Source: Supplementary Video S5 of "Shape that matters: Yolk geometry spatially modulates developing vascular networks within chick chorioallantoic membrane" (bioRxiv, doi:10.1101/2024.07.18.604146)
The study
The authors culture the whole contents of fertilized chicken eggs outside the shell in PDMS containers of different shapes (circle, square, triangle, star) and examine the blood vessels. They also built a container that pneumatic actuators compress from circle to square and back.

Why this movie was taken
It belongs to the shape-shifting test on one embryo at development day 4 (before actuation, after 1 h as a square, 1 h after return to a circle). It is listed as vessel perfusion in the left side of the CAM after actuation; which time point is not stated. S6 is the right-side counterpart, and the file number alone does not rule out a swap. Single camera view in visible light; no fluorescent marker is described. The methods mention filming circulating red blood cells. The first and last frames show shifted fields. No clock or scale bar is visible; frame interval and scale are not given.

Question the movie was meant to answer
What do the vessels and the blood flow in them look like in this region after the container has been actuated?

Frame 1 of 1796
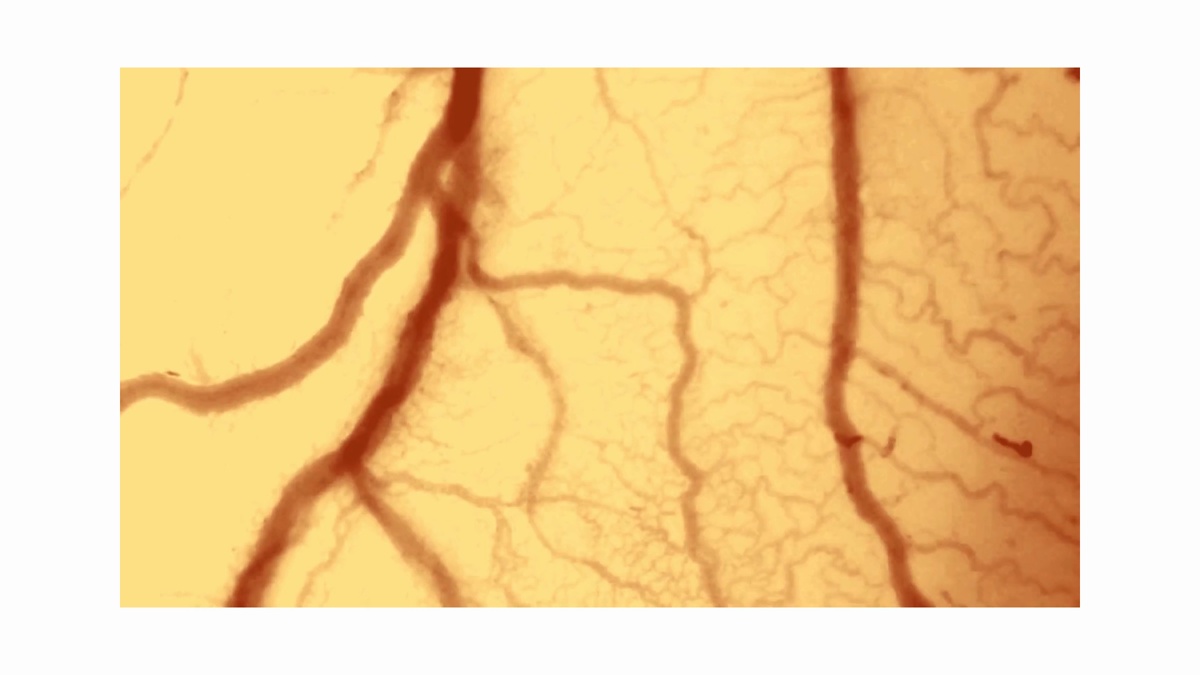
The chick embryo's extraembryonic circulation is a closed loop: the heart pumps red blood cells out through arteries, across a fine capillary plexus where exchange occurs, and back through veins. Haemoglobin in those cells absorbs light, so the blood itself supplies the contrast and the thin vessel walls are barely seen. The authors call this tissue CAM. At day 4 the allantois is normally only just emerging, so many of these vessels may belong to the yolk sac circulation.

The network here is already hierarchical. A wide trunk divides into large branches, a narrower side branch turns sharply away from it, and a second large vessel runs through a mesh of tortuous small vessels. The trunk looks darkest, probably because its blood column is deepest, though haematocrit and oxygenation could contribute. A small clear gap near the trunk's upper fork may be a tissue pillar or merely space between overlapping vessels.

Reshaping the container could stretch or kink vessels and alter their resistance, so the test is whether blood still passes through them. In this post-actuation view the major vessels remain blood-filled and continuous, without obvious collapse. A still frame cannot show whether blood is moving, or which vessels are arteries and which veins.

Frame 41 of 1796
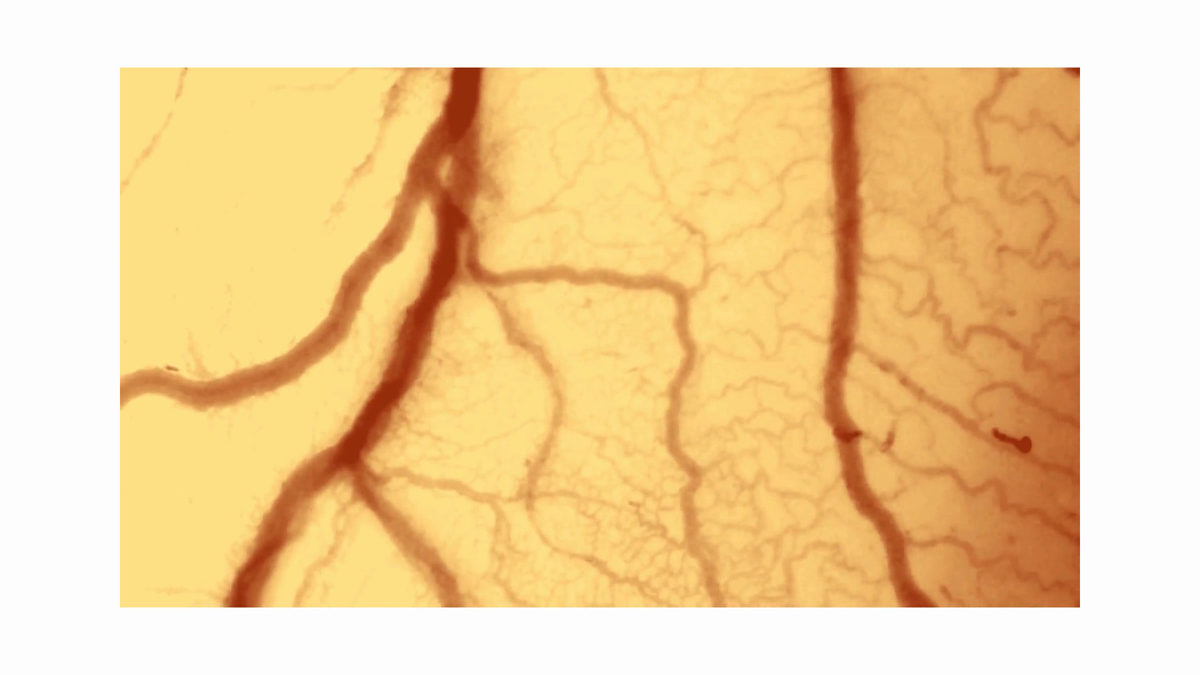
Blood is already moving through this post-actuation network while its vessels stay open. Fine graininess in the blood travels along the branch beside the trunk and along the first stretch of the sharply bent side branch, in both cases toward the trunk, so these two probably drain, as veins. In the second large vessel the grain travels the opposite way, from the end level with the trunk's wide end toward the lower end, as an artery would carry it if the embryo lies beyond that wide end. The interval is short, so these directions are moderately secure, and the trunk's blood is too dark to read.

The trunk, its branches and the attached dark specks stay almost still and then shift together by a small fraction of a vessel width at the very end. Because vessels and tissue move together, this is displacement of the membrane or the view, not bending or remodelling; heartbeat, embryo movement or stage drift could each do it.

The large vessels keep their calibre, with no sign of spasm, collapse or draining. The fine mesh stands out slightly better and the clear gap near the upper fork shrinks as the scene darkens a little, so neither shows capillary recruitment or favours overlap over a pillar.

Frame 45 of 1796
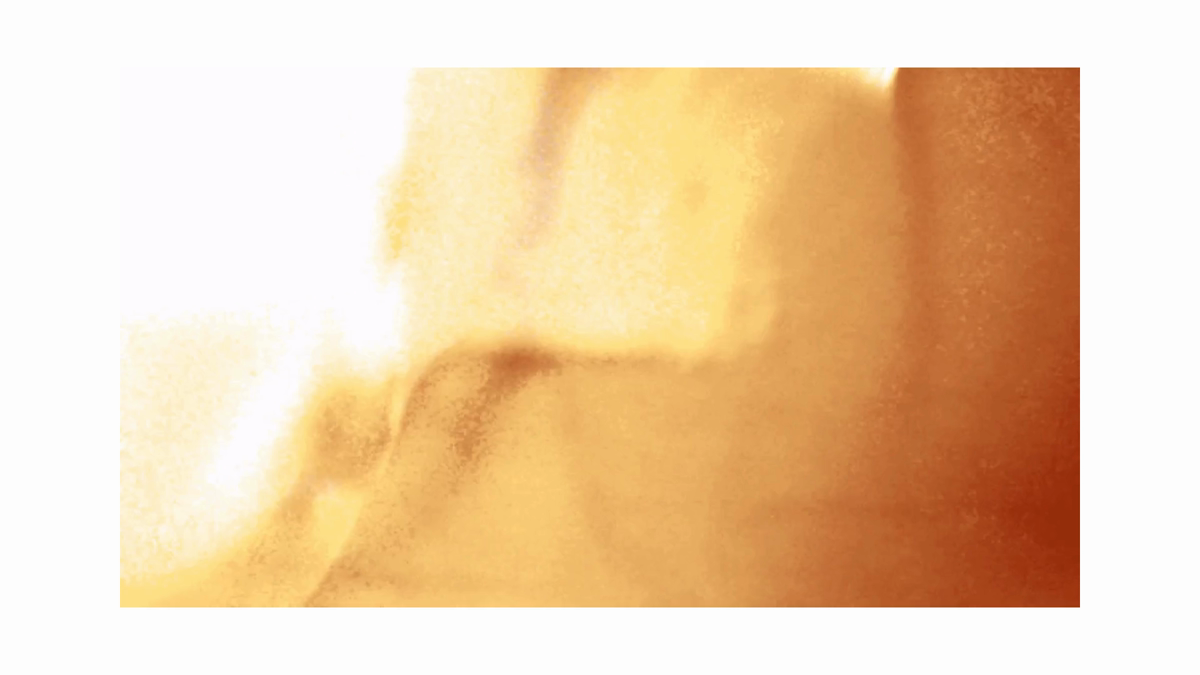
The vessels have most likely not changed; the whole preparation or the camera is being moved, so this interval says almost nothing about circulation. One frame after the last sharp view, steep vessels such as the trunk are smeared broadly sideways, while the side branch lying along the direction of movement stays a thin, traceable line. Spasm or collapse would narrow or empty particular vessels; it would not streak vessels, mesh and dark specks together along one axis.

By the current frame the network can no longer be followed, and its blurred, step-like borders could mix tissue, refocusing and compression remnants. I would not read the pale area as blood loss or the dark area as haemorrhage or pooling. The small late shift in my previous note now looks more like the start of this repositioning than heartbeat or amnion contraction. Whether perfusion continues must wait for a stable view, which may show a different part of the bed.

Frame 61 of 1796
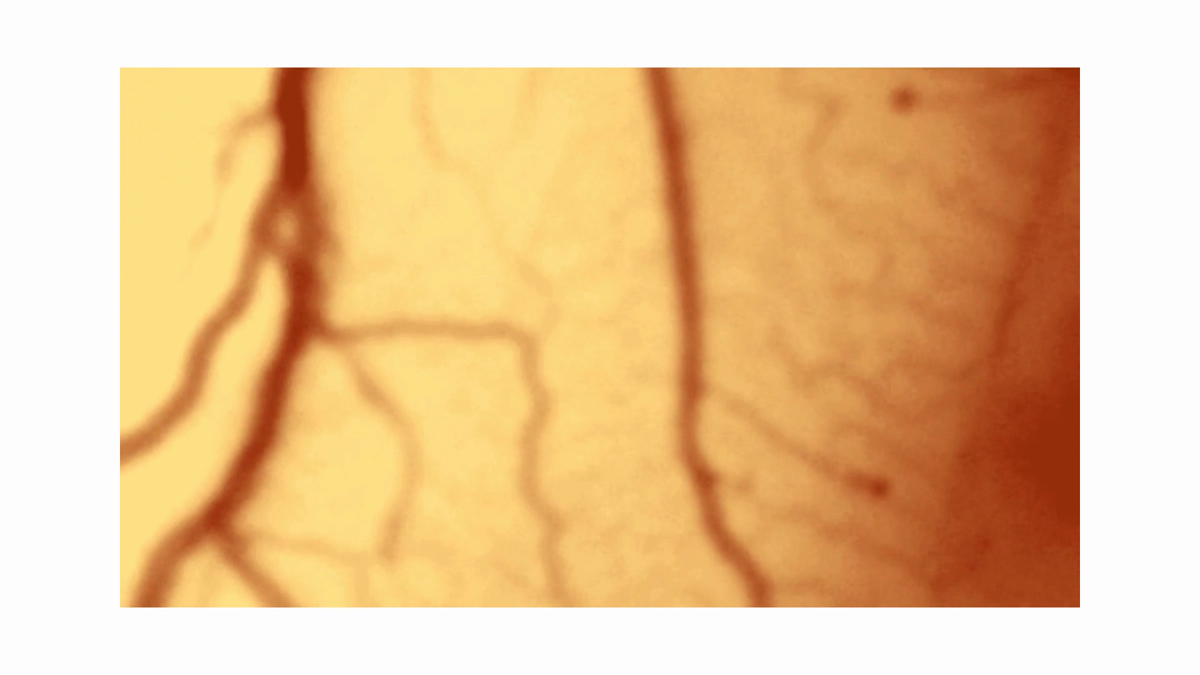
The same vascular bed is back in view and still blood-filled, so the disruption came from repositioning and not from circulatory failure. The trunk, its fork, the sharply bent side branch and the second large vessel keep their connections, with no obvious narrowing or draining. The side branch and tortuous mesh regain contrast as the view settles, though it stays softer than before the move; with focus and image detail recovering together, that is not evidence of capillaries refilling.

The clear gap at the fork fades and returns as the image softens and sharpens. It stays compatible with either overlapping vessels or a tissue pillar.

Beside the second large vessel, a fine vessel seems to run into a dark spot that survived the move. In the sharp opening view this spot was a dark, elongated body lying beside the fine vessel, which continued past it, so it is probably not the vessel's end. Clotted blood or debris held on the membrane would both look as dense and move with the tissue. Vessel patency is supported, but this view is too soft to follow the blood.

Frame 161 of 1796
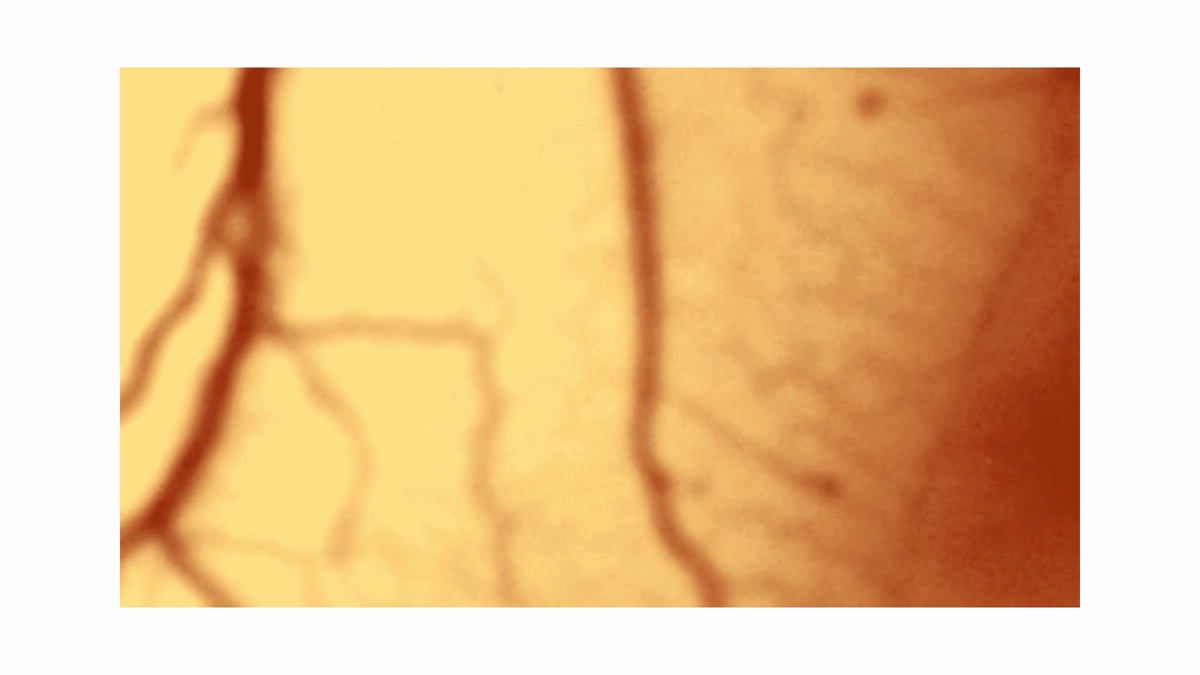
The vessels keep their blood and connections over this interval, with no sign of a vascular response. The trunk, its branches, the second large vessel and the dark spots shift together, mostly early on, with spacing preserved, so the tissue or view drifted and the network was not stretched.

The fine vessels between the trunk and the second large vessel seem to empty by the current frame, but this is not capillary shutdown. They were visible midway, when the whole scene darkened, and faded as the background brightened, because thin blood columns absorb too little light to survive overexposure. The slightly slimmer trunk likewise need not mean constriction, and the dark region beyond the mesh expanded and shrank with the same brightness change, which argues against blood pooling.

The gap at the fork stays in place throughout, consistent with a small vascular loop or pillar, though overlap remains possible. The dark body beside the fine vessel does not spread, as expected of a clot or debris and not of an active leak. The view is too soft to follow blood movement here.

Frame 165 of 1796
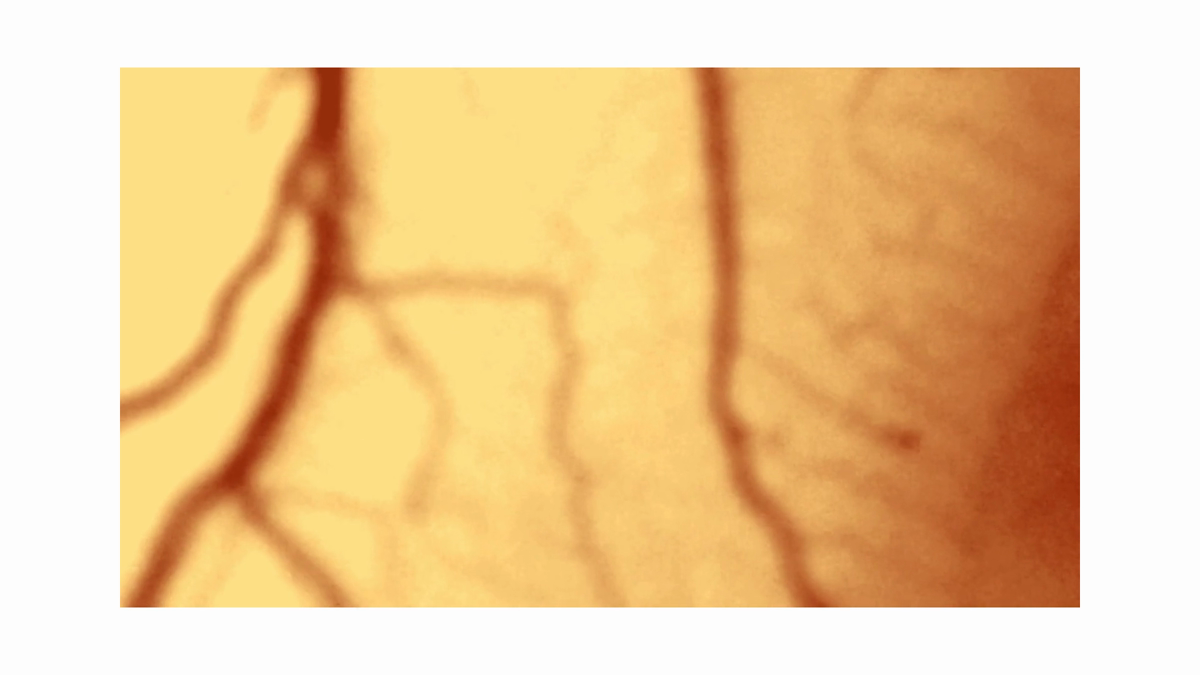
The vessels stay open and blood-filled while the whole preparation or view is repositioned again. The trunk, both its forks, the angled side branch, the second large vessel and the dark body beside the fine vessel all move by about the same amount. Their spacing is preserved, so the network was neither stretched nor kinked. The side branches and fine mesh briefly fade during the fast movement and then return along the same courses, which fits motion blur better than interrupted flow.

The move exposes more of the trunk's lower fork, where a broad daughter vessel continues alongside a narrower one, both blood-filled. This unequal split probably reflects unequal flow shares, but calibre cannot tell us whether blood divides or merges here.

The dark region beyond the mesh appears to shift roughly with the vessels, so it is probably part of the preparation, perhaps deeper tissue or yolk, rather than purely uneven lighting. Blood movement cannot be followed through this displacement.

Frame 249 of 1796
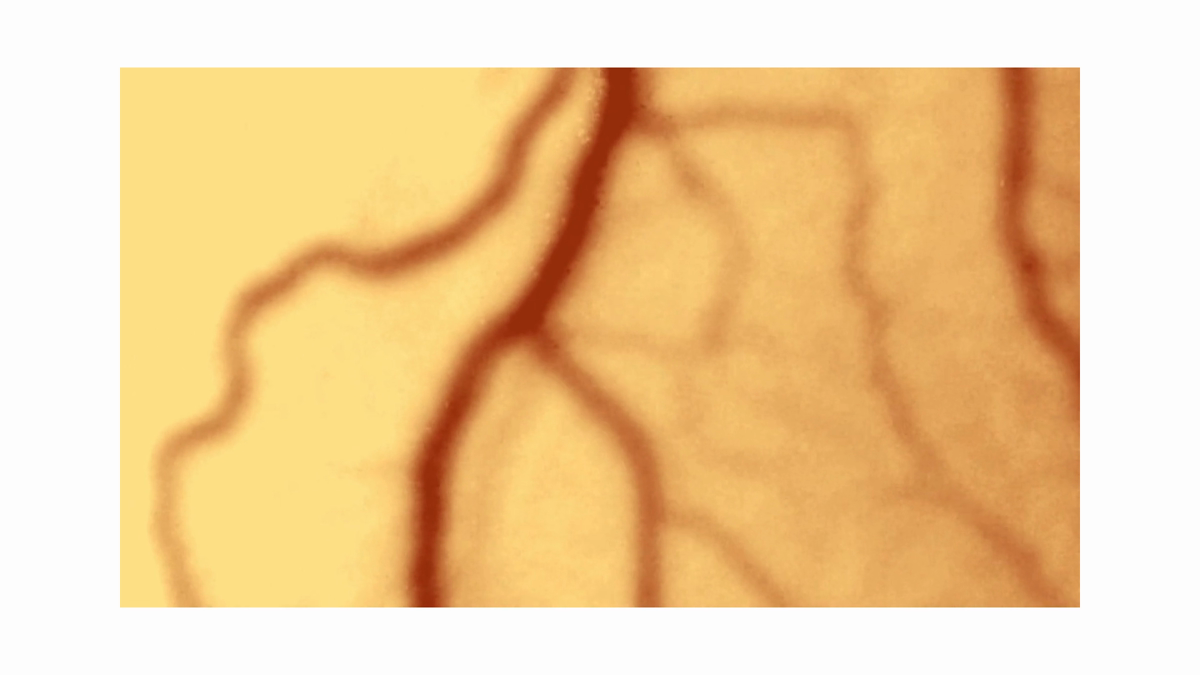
The vascular bed remains open and blood-filled, while continued repositioning reveals where its branches lead. The trunk, lower fork, angled side branch and second large vessel shift together with their spacing kept, so the tissue shows no visible stretching. The dark region moves out with them, supporting my view that it belongs to the preparation.

The branch beside the trunk winds in several bends and becomes thinner and paler farther away, as its blood column shrinks. Its bends could come from vessel growth outpacing the membrane or from slack after reshaping; without a pre-actuation view of this vessel, they cannot be credited to actuation.

The angled side branch now appears to meet another fine vessel and continue as a wider one. That suggests a convergence, which would fit the drainage toward the trunk seen at the start, though vessels merely crossing at different depths would look similar. The narrower daughter at the lower fork also gives off its own side branch. Blood movement cannot be followed while the view is soft and shifting.

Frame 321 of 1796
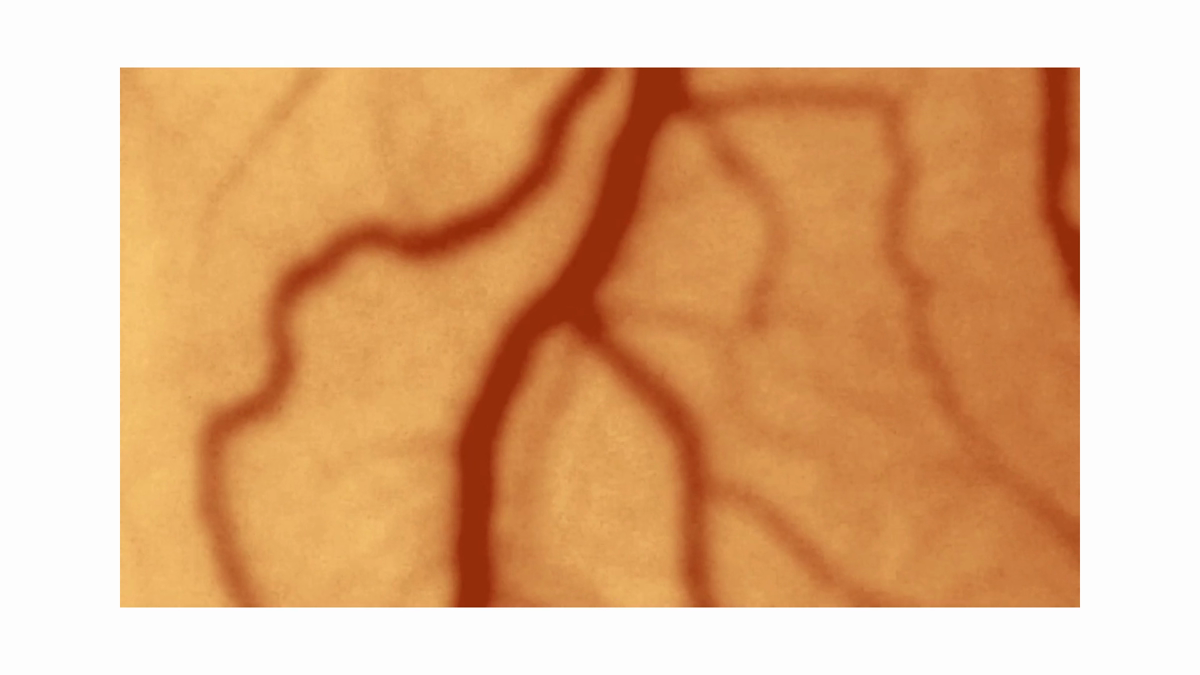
The vascular bed keeps its layout and blood supply, and the tissue around the winding branch, which had looked bare, proves to be vascularised. After a small early shift of the whole network, the vessels hold nearly still. Late in the interval fine vessels appear beyond the winding branch, and faint twigs beside the broad daughter stand out better. Vessels and background darken together, so thin blood columns are probably emerging from overexposure, not filling or sprouting. This supports my earlier reading that the fine vessels had not shut down. The trunk's apparent thickening follows the same change and is not evidence of vasodilation.

Between the two forks, two fine branches leaving the trunk appear to meet, a possible small loop offering blood a parallel route, unless they cross at different depths. A faint band alongside the broad daughter could be a deeper companion vessel or its shadow on the yolk. The convergence I proposed along the angled side branch is less distinct here and remains tentative. The view stays too soft to follow blood movement, so lost grain here says nothing about stalled flow.

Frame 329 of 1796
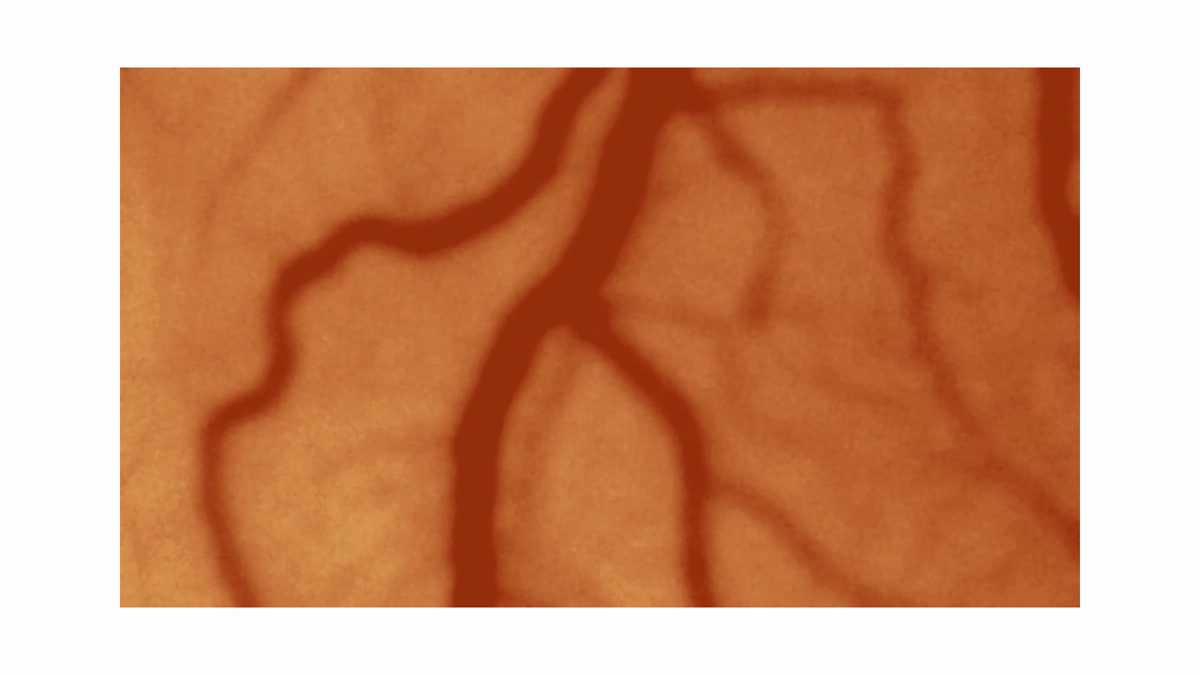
The vessels show no visible response over this short interval: their forks, bends and spacing stay put while the whole scene steadily darkens. Tissue between vessels darkens along with the blood, most strongly around the winding branch, so exposure or lighting is the likely cause, rather than engorgement. The trunk and broad daughter look wider because the thinner blood at their edges now also reads as dark, which is not vasodilation.

The far part of the winding branch now looks nearly as dark as its near part. I therefore overstated its paling as a sign of a shrinking blood column; bright background contributed, although the vessel does still narrow.

Where the angled side branch widens, a faint second vessel again seems to join it, modestly strengthening the proposed convergence, though a crossing remains possible. The shorter fine branch from the trunk still ends in a dark blunt tip near its neighbour, so it may dive deeper there instead of closing the loop I suggested. Blood movement cannot be followed in so short and soft an interval.

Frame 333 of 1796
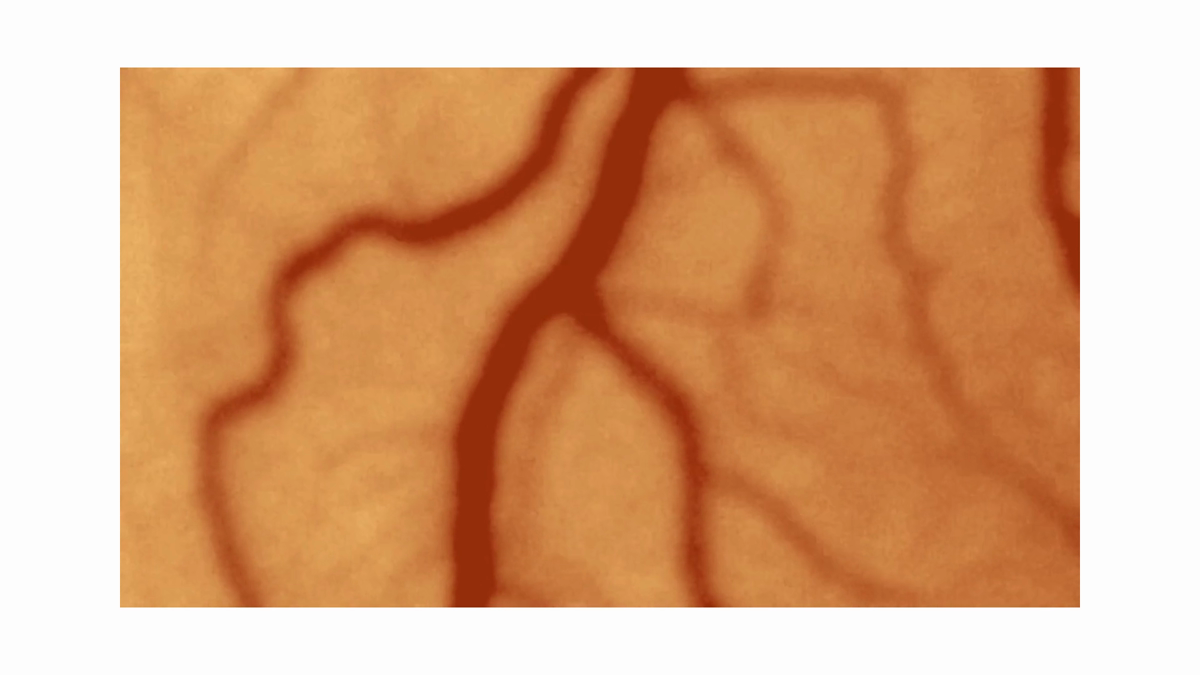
The vessels show no visible response: the network holds its course and connections while tissue and blood brighten together, mostly after the first frame. This reverses the previous darkening, and the trunk and winding branch look slimmer again without their midlines moving. Blood at the vessel edges is thin enough to be washed out by brighter exposure, so this is not vasoconstriction, just as the earlier widening was not vasodilation.

The winding branch now pales progressively toward its far end, while the trunk and broad daughter stay uniformly dark. The darker exposure had hidden that gradient, so my last correction went too far: a shallower blood column probably does contribute, along with the brighter background there.

The faint branch leaving the lower fork now appears to reach the dark tip of the short fine branch, modestly reviving the small loop I proposed, though a crossing at different depths remains possible. Red cell movement cannot be followed in these few soft frames, which is not evidence of stalled blood.

